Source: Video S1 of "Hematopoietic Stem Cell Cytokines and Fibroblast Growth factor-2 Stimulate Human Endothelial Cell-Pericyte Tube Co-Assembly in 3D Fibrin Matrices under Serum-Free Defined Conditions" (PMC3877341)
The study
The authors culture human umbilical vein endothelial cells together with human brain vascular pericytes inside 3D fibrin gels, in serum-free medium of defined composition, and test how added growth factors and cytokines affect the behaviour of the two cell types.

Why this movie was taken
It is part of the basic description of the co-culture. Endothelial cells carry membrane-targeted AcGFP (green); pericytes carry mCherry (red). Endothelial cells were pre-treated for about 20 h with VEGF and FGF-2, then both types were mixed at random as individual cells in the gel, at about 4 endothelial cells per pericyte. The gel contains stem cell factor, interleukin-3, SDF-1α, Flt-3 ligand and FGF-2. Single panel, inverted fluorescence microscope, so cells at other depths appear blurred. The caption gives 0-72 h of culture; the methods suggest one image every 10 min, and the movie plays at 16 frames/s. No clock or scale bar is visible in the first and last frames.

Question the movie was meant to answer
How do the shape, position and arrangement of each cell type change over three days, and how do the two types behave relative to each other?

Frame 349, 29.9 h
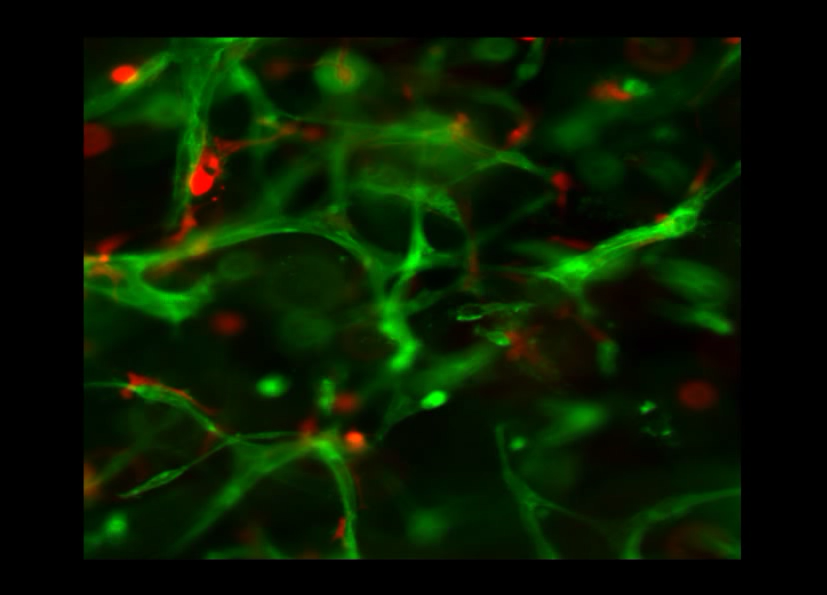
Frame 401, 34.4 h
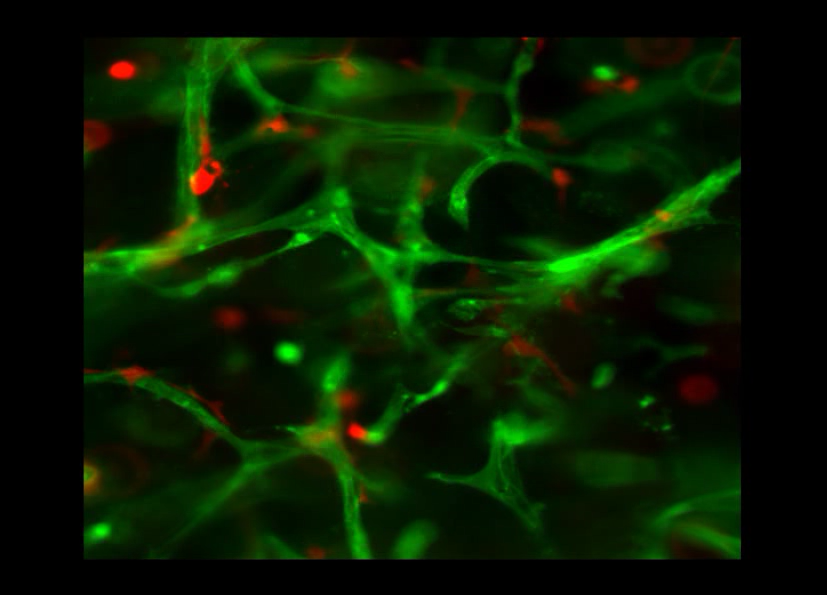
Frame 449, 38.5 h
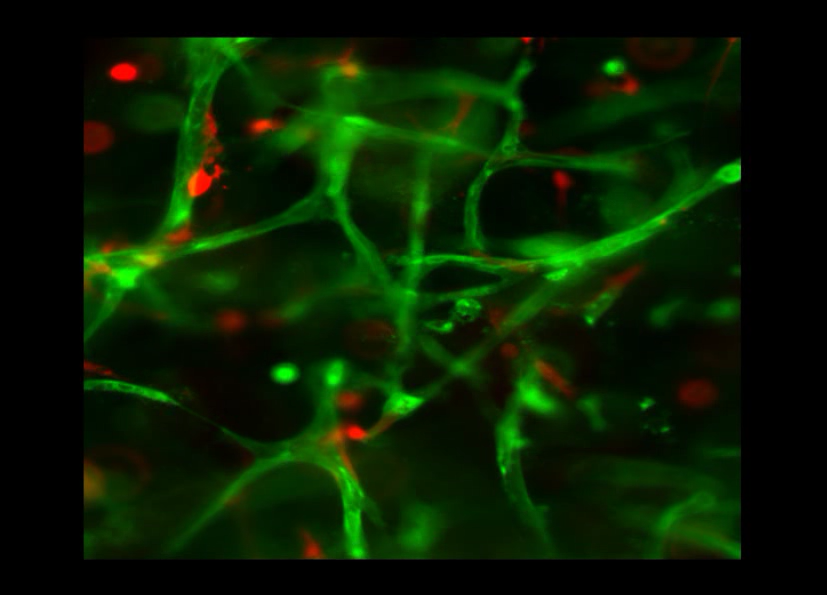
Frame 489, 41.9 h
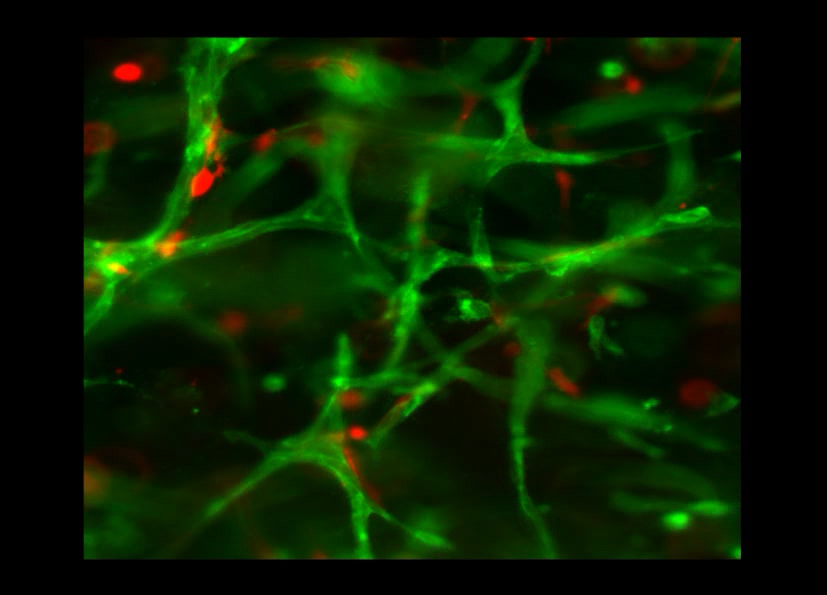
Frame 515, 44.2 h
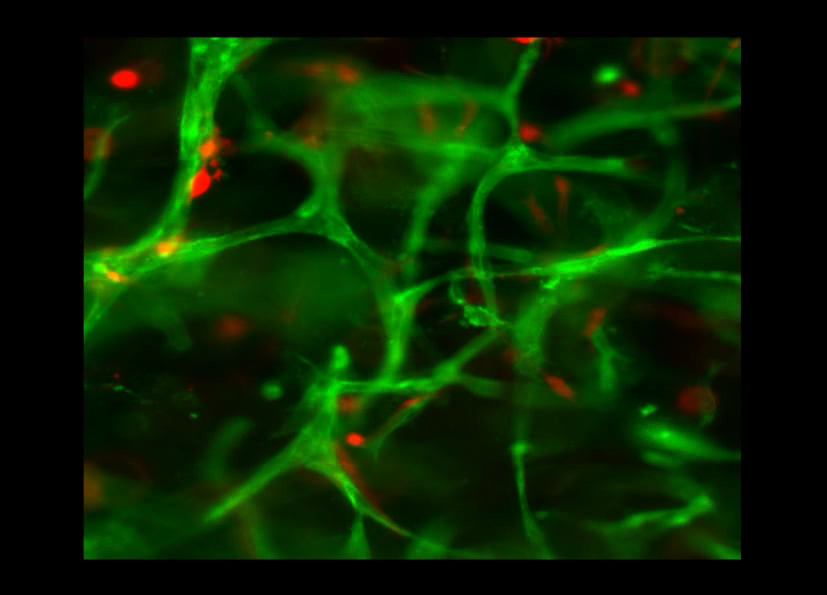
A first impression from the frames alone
Broken endothelial links re-form along nearly the same path. The bridge parts by 28.5 h and returns by about 33 h. The curved branch is reduced to a beaded tail at 41.9 h but is continuous again by 43 h, much faster than its first growth over several hours. The neighbouring branch also returns to the column by 48.3 h. Matrix tunnels cleared by membrane-bound proteases are known from related cultures, so a lasting path memory is plausible. Fibrin is not visible, and leftover thin membrane threads or pericyte processes could also guide regrowth.

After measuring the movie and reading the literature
A broken vessel link refilled, perhaps by another cell
In a gel culture of human vessel-forming cells, one of three thin links examined came apart for about an hour and a half and was rejoined from one side, meeting the piece left standing; whether another cell did this, or whether the gel guided it, was not tested.

What could not be tested comes first. Cell exchange needs nuclear or single-cell labels; path memory needs visible fibrin and a protease block. None is in these movies. The path-overlap test has no fair null, because both ends of the only real gap were fixed.

The first reader described three links that break and re-form, one much faster than at first. One of the three is a clean break. The curved branch thins to a beaded tail and parts from the upper junction. For about 1.7 h, from 40.9 h, there is a gap of at most 20-26 px, while a stump stands on the bridge. Signal in the gap falls to background and returns. No pericyte process lies there, and the stump stays sharp. The bridge keeps a dim visible thread, though its weakest points reach background. The left branch is blurred and only dims.

The speed claim fails: about 26 px/h against 20 px/h once under way, or 13-14 px/h overall. The earlier growth was itself a return, after a fine process had withdrawn. The new strand lies within 4-6 px of the old one, but the unbroken strand swayed by 8 px, so this argues neither for nor against a track.

My preferred reading, inferred at about even odds, is exchange of cells in a thin strand. The tail's bead keeps sliding away after the link has closed. Later another bright segment withdraws without a break, and in S2 a bright cell refills a thinned cord. These are three episodes in two of four movies, picked by eye. The membrane label does not separate neighbours, so the upper cell may simply have re-extended.

Vacated ground was re-occupied about twice as often as matched ground in two of four movies, S1 and S4, and not detectably in S2 or S3. Sway and focus raise that score, and the test was not validated on the known event. The break-and-refill detector missed it and is discarded.

The source paper shows fibrin tunnels in fixed cultures but, in what I read, no broken links re-forming. The nearest paper opened describes stranded endothelial segments on collagen IV tracks in rat mesentery, apparently rejoined over days and not followed live; another reports sleeves that are not reused. What is left is one short rejoining, watched live: an ordinary remodelling event.

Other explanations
1. The same upper cell withdraws and re-extends, with no exchange (about 20%). FOR: the process at this site withdrew and regrew before (f373-453). AGAINST: the tail stays on the bridge side and continues to move away from the upper cell.
2. Guidance by a cleared fibrin tunnel or deposited matrix as a necessary cause (about 15%; may co-exist with the others). FOR: tunnels exist in this system (Fig. 7A, 120 h); re-occupation about 2x matched controls in S1 and S4. AGAINST: 2 of 4 movies show no detectable enrichment; fibrin not imaged; speed only about 1.3x at matched phases. The off-centre arrival is weak evidence either way, since the strand sways by as much. Sway and focus changes also raise the re-occupation score.
3. Thin membrane thread across the gap, below detection (about 10%). FOR: dim thread in the bridge, remnant thread in S2. AGAINST: gap contrast fell to 1.5 grey levels; a very fine tether could still be missed in compressed widefield video.
4. Focus or depth artefact (about 3% for the curved branch, likely for the left branch). AGAINST for the curved branch: the beaded stump stays sharp.
5. Pericyte process as guide (about 2%). AGAINST: no red process in the gap.

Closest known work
Nearest opened: PMC3655287 (opened in part), rat mesentery: disconnected endothelial segments linked by collagen IV tracks, apparently re-incorporated on regrowth; it also summarises Mancuso 2006 (tumour vessels regrow along sleeves). Same: stump plus possible track. Different: in vivo, days, fixed tissue, segments not followed over time. Left as new: only that one such rejoining is watched live over about 1.7 h in fibrin culture.
PMC6863948 (opened in part), cornea: empty sleeves NOT reused after 30 days.
PMC3877341 (opened in part): same culture; tunnels, no break/re-form analysis.
Abstract only: PMC6594931 (cell mixing and overtaking in sprouts); PMC3795766 (zebrafish pruning by rearrangement and detachment).
The original guidance-tunnel paper (ref. 45) was not found by the searches, so its regrowth results are unchecked.

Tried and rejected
Min-cost tracing at f489 invents a path across the gap, so tip positions and band profiles were used. First re-occupation test (2.55, 1.54, 1.65, 3.81 in S1-S4) fell to 2.08, 1.00, 1.27, 2.08 after requiring empty pixels and matching within tiles. That stricter test requires 1.5 h of emptiness and did not list the known event among its large components, so it is not validated on it. Inspected candidates in S2 and S4 were a swaying cord and lumens in a broad sheet. The bridging-event detector missed the known event; its counts are not used. Randomly rotated paths were not run: with both ends fixed they are not a fair null.

